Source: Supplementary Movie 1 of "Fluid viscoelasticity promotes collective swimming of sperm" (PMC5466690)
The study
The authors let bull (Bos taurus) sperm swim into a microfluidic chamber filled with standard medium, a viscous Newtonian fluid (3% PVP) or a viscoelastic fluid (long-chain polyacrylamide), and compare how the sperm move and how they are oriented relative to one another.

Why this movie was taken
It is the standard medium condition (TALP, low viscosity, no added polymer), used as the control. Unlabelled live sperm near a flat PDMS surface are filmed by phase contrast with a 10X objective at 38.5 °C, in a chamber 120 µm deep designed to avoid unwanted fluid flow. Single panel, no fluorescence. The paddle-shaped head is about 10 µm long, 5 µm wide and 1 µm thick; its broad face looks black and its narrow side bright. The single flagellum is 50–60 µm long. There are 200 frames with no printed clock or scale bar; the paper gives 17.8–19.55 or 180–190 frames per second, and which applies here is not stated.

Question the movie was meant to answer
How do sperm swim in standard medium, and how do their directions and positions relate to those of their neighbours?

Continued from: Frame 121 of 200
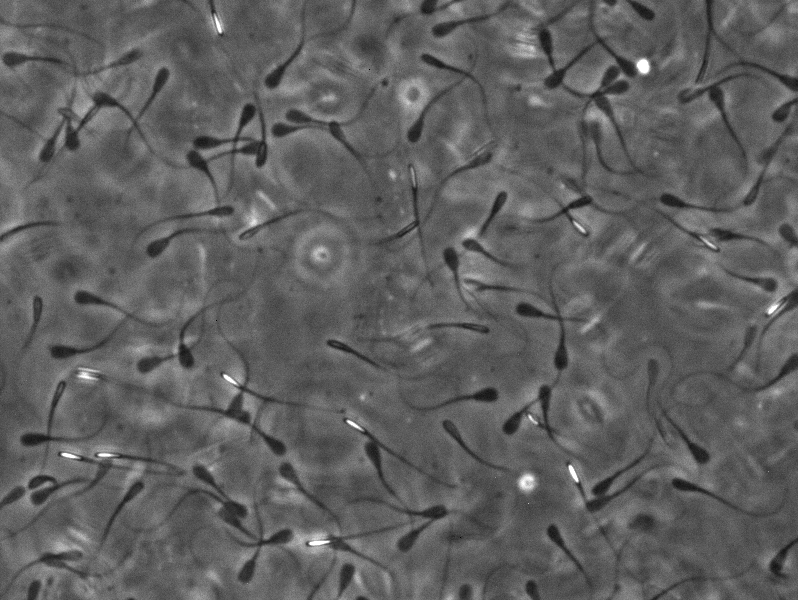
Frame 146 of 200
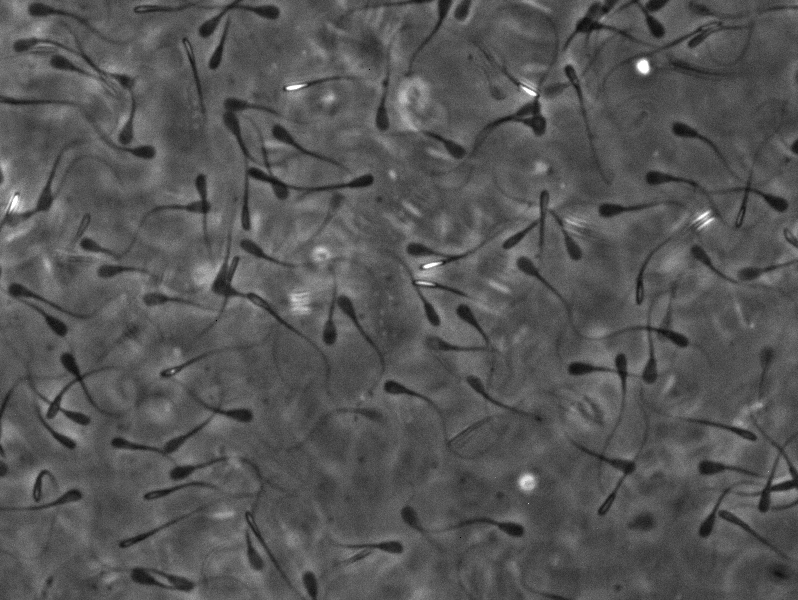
The sperm now form one of the clearest shared-heading sets so far, yet it does not last. By frame 125, about four to six sperm in the middle of the field point leftward with heads bunched and tails trailing together. A similar set lies roughly three head lengths further left by frame 133, probably the same cells moving at about 75 µm/s at the slower recording rate. Meanwhile another sperm, probably one cell throughout, descends obliquely to the group's front without visibly taking its heading. The heads fan out between frames 133 and 138 just as they reach a rounded particle, and by 146 mixed headings fill the area. Similar speed, brief contact or close-range flow could gather such a set; the obstacle, the crossing cell or their own turning could have dispersed it.

In the lower left, a sperm with a hairpin tail keeps its place throughout, so the bend belongs to the cell and its tail is probably abnormal. Left of centre, the long-stuck sperm has pivoted from pointing down to pointing right without leaving its spot, as a beating cell tethered by its head would.

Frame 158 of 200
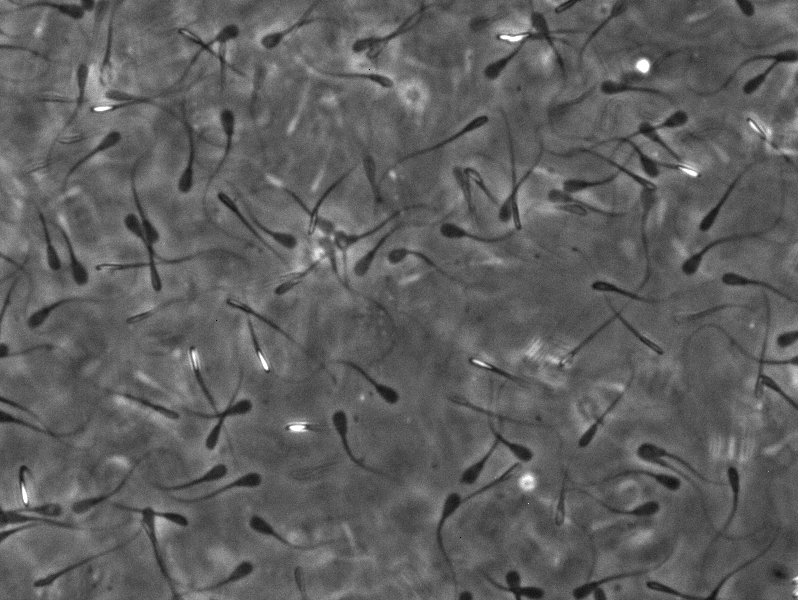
The sperm again gather by catching up, without settling into a common direction. Right of centre, two slow cells swim leftward on nearly parallel courses throughout. The rear one advances about three head lengths in ten frames and the front one nearly two, probably 55 versus 35 µm/s at the slower recording rate, so their heads end about one length apart. Unequal thrust explains this without attraction. Both look broad-faced in virtually every frame, so either rolling is hidden by the sampling or these slow cells swim flat. By frame 158 several heads just ahead of and beside them point rightward, making adjacent opposing streams.

Near the middle, heads on mixed headings collect around a rounded particle by frame 158; crossing traffic or brief sticking could do this.

The lower-left hairpin-tailed sperm appears in every sampled frame, shifting less than one head length while its head turns from dark to bright edge. This strengthens the case for one abnormal cell with poor propulsion, but still able to tilt or rock.

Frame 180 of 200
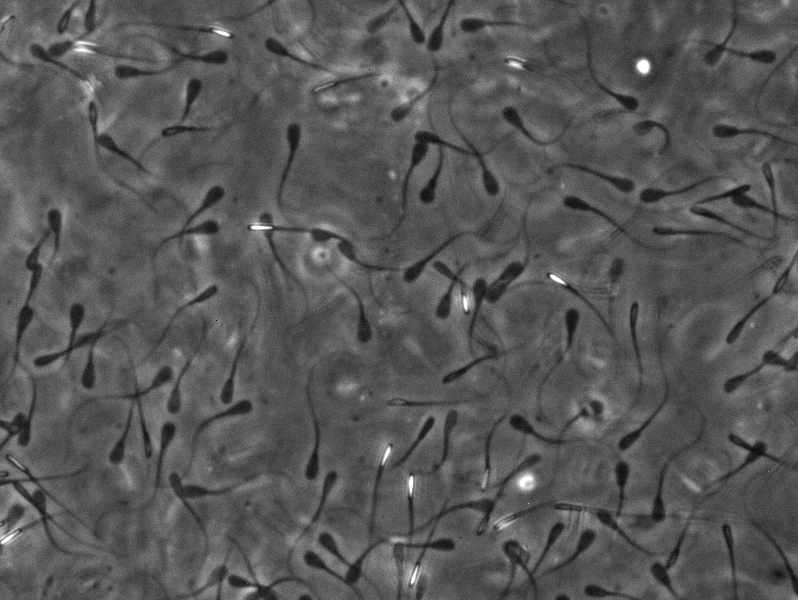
The slow, broad-faced pair right of centre is still together: from frame 158 to 180 the two stay about one to two head lengths apart and bend the same way, from leftward to obliquely downward. A third slow, broad-faced sperm runs beside them around frames 164–174. Similar speeds and the same curving beat could hold such neighbours parallel without attraction, although close-range flow is not excluded.

A faster file also survives oncoming traffic. Two sperm swim leftward and slightly up; from frame 173 to 180 the leader covers a little over four head lengths and the follower little more than three, roughly 115 versus 90 µm/s at the slower recording rate, so their spacing grows from about three to nearly four lengths. The leader's head turns edge-on at 179 and broad again at 180, consistent with rolling. A rightward swimmer passes between them and no cell is visibly deflected.

The heads around the central particle at 158 have largely left by 173, so crossing traffic fits better than firm sticking. Elsewhere, many sperm on the left lie roughly upright, but heads face both up and down. The hairpin-tailed cell creeps to the left edge, where by 170 its bent tail lies outside the field.

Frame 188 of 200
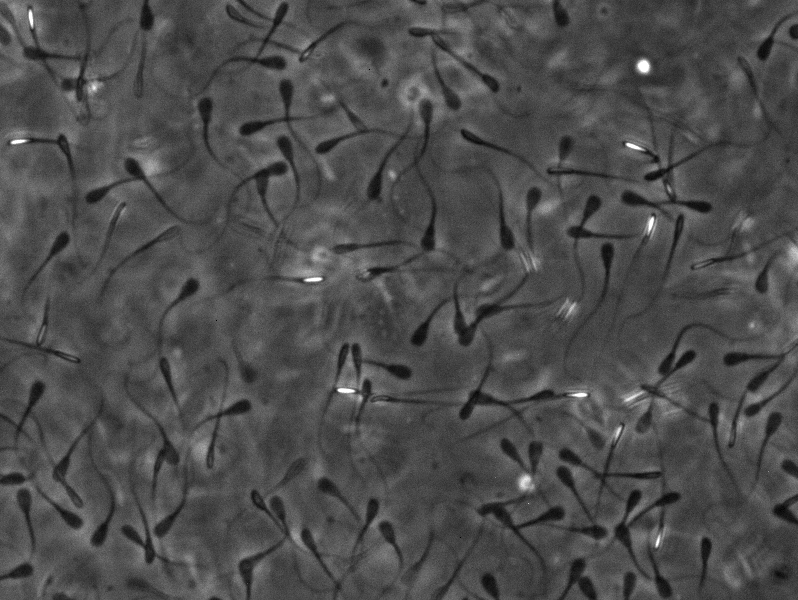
The sperm still meet in passing, but one encounter near the middle may show brief steering. A leftward sperm there, narrow-faced in most sampled frames, moves less than one head length in eight frames, so its thrust is weak or it is partly adherent. A faster sperm comes up obliquely from behind, lies almost along it by frame 184 and has probably passed it by 188, now heading nearly straight left. Contact or close-range flow could have turned it, though yaw or an asymmetric beat could too; their unequal speeds end the alignment.

Nearby, a slow downward swimmer swings counterclockwise by roughly 70–90°, to face right between frames 185 and 188, as upward swimmers arrive beside it. The timing suggests an interaction, but its head stays broad throughout and it was already tilting that way earlier, so a flat, asymmetric beat could turn it alone.

Two of those upward swimmers show bright edges at frames 180 and 184 and broad faces at 185, but differ at 183, so rolling in step is not established. In the lower right, heads crowd around the rounded particle on mixed headings.

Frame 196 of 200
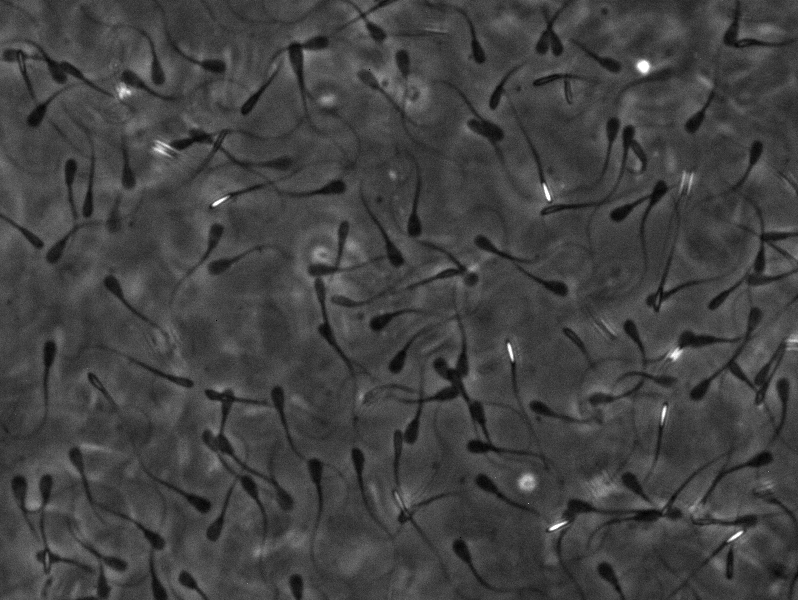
The sperm are still not settling on one direction, but one passing encounter ends in a hold-up. At the lower left, a sperm with a straight tail swims over the head of a stationary one at frames 190–191, then stops beside it. From 192 to 196 the two lie side by side, barely advancing, and the newcomer's tail is bent into a U that passes under its neighbour's neck. Its tail may be caught on the neighbour, or its head may have stuck; either would give a parallel pair without cooperative pairing.

Right of centre, two upward swimmers emerge from a crossing about one head length apart at frame 193, but diverge to more than two by 196. The one veering left covers nearly three head lengths in five frames, probably 100 µm/s at the slower recording rate, so thrust separates them. Below them, another upward sperm advances about two head lengths from frame 191 to 196; its head goes bright edge, broad, narrow, broad, bright edge, consistent with rolling.

In the upper right, a sperm keeps a hooked tail in almost every frame while staying near one place, so overlap is unlikely and its tail is probably abnormal. In the lower right, several sperm lie nearly along one line by 196, but their heads face opposite ways.

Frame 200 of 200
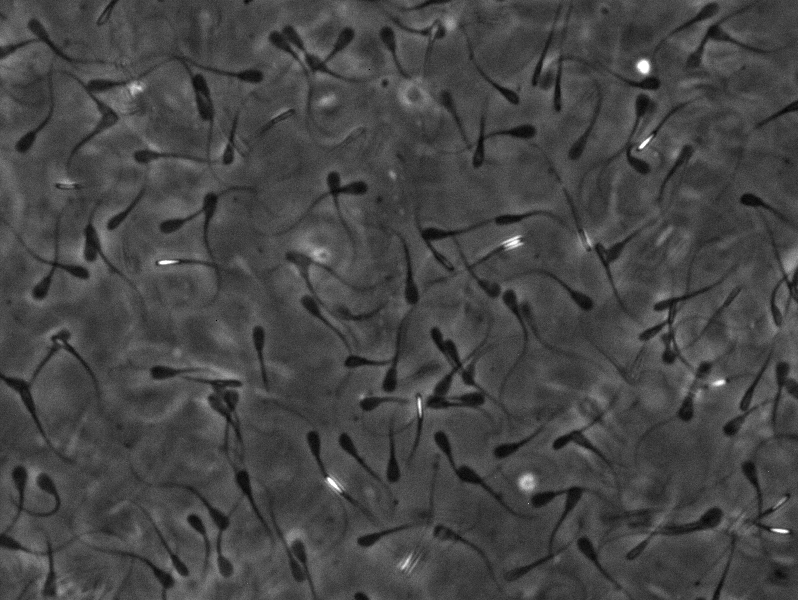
The sperm end the movie still swimming independently, with very different progress among close neighbours. Right of centre, one swims obliquely downward for about two and a half head lengths in four frames, roughly 120 µm/s at the slower recording rate. Its head goes bright edge, broad, narrow, broad, bright edge, consistent with rolling, and its heading holds as a leftward swimmer crosses close by. A neighbour covers little more than one head length, nearer 60 µm/s, and stays broad-faced in every frame while its tail bows into an arch. Its flagellum probably works but yields less thrust, and rolling could be missed between frames.

The side-by-side pair at the lower left still barely moves. The right-hand cell's tail keeps its U-bend in every frame while its head swings leftward over the other's. A bend that persists while the head pivots fits a tail snagged on the neighbour or a partly stuck cell better than pairing, though an abnormal tail could contribute.

Across the recording, shared headings arose through similar speeds, catching up or brief encounters; the longest-lived neighbours were slow, broad-faced sperm curving the same way. No lasting common direction developed. This movie alone cannot show whether a viscoelastic fluid would change that.

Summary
Each sperm is driven by its own flagellum, in which dynein-powered microtubule sliding makes bends that push on a fluid where inertia is negligible. From frame 1 the cells are crowded and point in all directions. By frame 18 nearly all have moved while rounded particles stay put, so thrust, not flow, carries them. Recording speed is not stated; the slower rate gives plausible swimming speeds and a movie of about 10–11 s. On that scale, the typical tracked sperm makes roughly 60 µm/s and individual swimmers cover about 35–130 µm/s. Many heads switch between broad face and bright edge as they advance (frames 45, 63, 100–104, 196–200), consistent with rolling; individual beats are not resolved. A few cells barely progress: one left of centre keeps its head in place while its tail swings, from frame 1 to at least 190 (about 10 s), pivoting from pointing down to pointing up. Others are nearly stationary at 45–54 and 192–200. Sperm cross, catch up and separate throughout. A loose leftward set at 125–133 (about 7 s) fans out beside a particle by 138. Two slow, broad-faced sperm stay one to two head lengths apart from about 149 to 194 (about 2.4 s).

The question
The movie largely answers it. Sperm in standard medium swim independently on mixed headings, with very unequal speeds. Neighbours lying side by side one to three head lengths apart show almost no shared direction: the mean cosine between their travel directions is about 0.02, 0.11 and −0.05 with increasing distance. The same measurement on the companion viscoelastic movie gives 0.62, 0.50 and 0.33, so it can detect alignment. Only within one head length is there a weak excess here (0.19, against 0.67). Small shared-heading sets do occur (54–63, 125–133, 149–194), but similar speeds, catching up or a shared curving path can explain them without attraction, and unequal speeds often end them (92, 173–180, 196). Most close crossings leave headings unchanged, although a few may steer or hold a cell (66, 188, 192). Cells sharing an axis often face opposite ways (76, 180, 196). Comparing two movies does not by itself separate elasticity from other differences between samples.

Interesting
First, rolling goes with speed and straightness. Tracks that almost never show a bright edge (90 tracks) move at roughly half the speed of those that often do (55 tracks), and mostly curve counterclockwise as displayed, by about 2° per frame, near 36°/s; frequent edge-showers have no net turn. In other work, non-rolling bull sperm swim in circles while rolling ones progress (PMC8387022), sperm without head spin lie very close to the chamber surfaces (PMC6199306), and surface slithering is slower (PMC4667638). Flat swimming against the wall is therefore a good candidate here. Confidence is moderate: sampling can hide turns, and height is not measured. Fast, depth-resolved tracking would test it. If neighbours share this curve and speed, they can stay parallel without interacting, as the 149–194 pair may do.

Second, non-progressing cells have several probable causes: a tethered head (left of centre), a hairpin or hooked tail (frames 115–170 and 176–200), and a tail apparently caught on a neighbour (192–200). Confidence is high for poor progress, low to moderate for cause. Non-stick coatings, gentle flow and high-magnification tail imaging could separate them.

Third, crossings have different outcomes: at frame 66 one sperm recovers its heading while another turns about 50°. Contact geometry or depth could decide this, and one sperm swimming across a particle (44–45) shows that depths probably differ, but spontaneous turning is possible. Confidence is low. Comparing many depth-resolved encounters with turning rates of isolated sperm would test it.

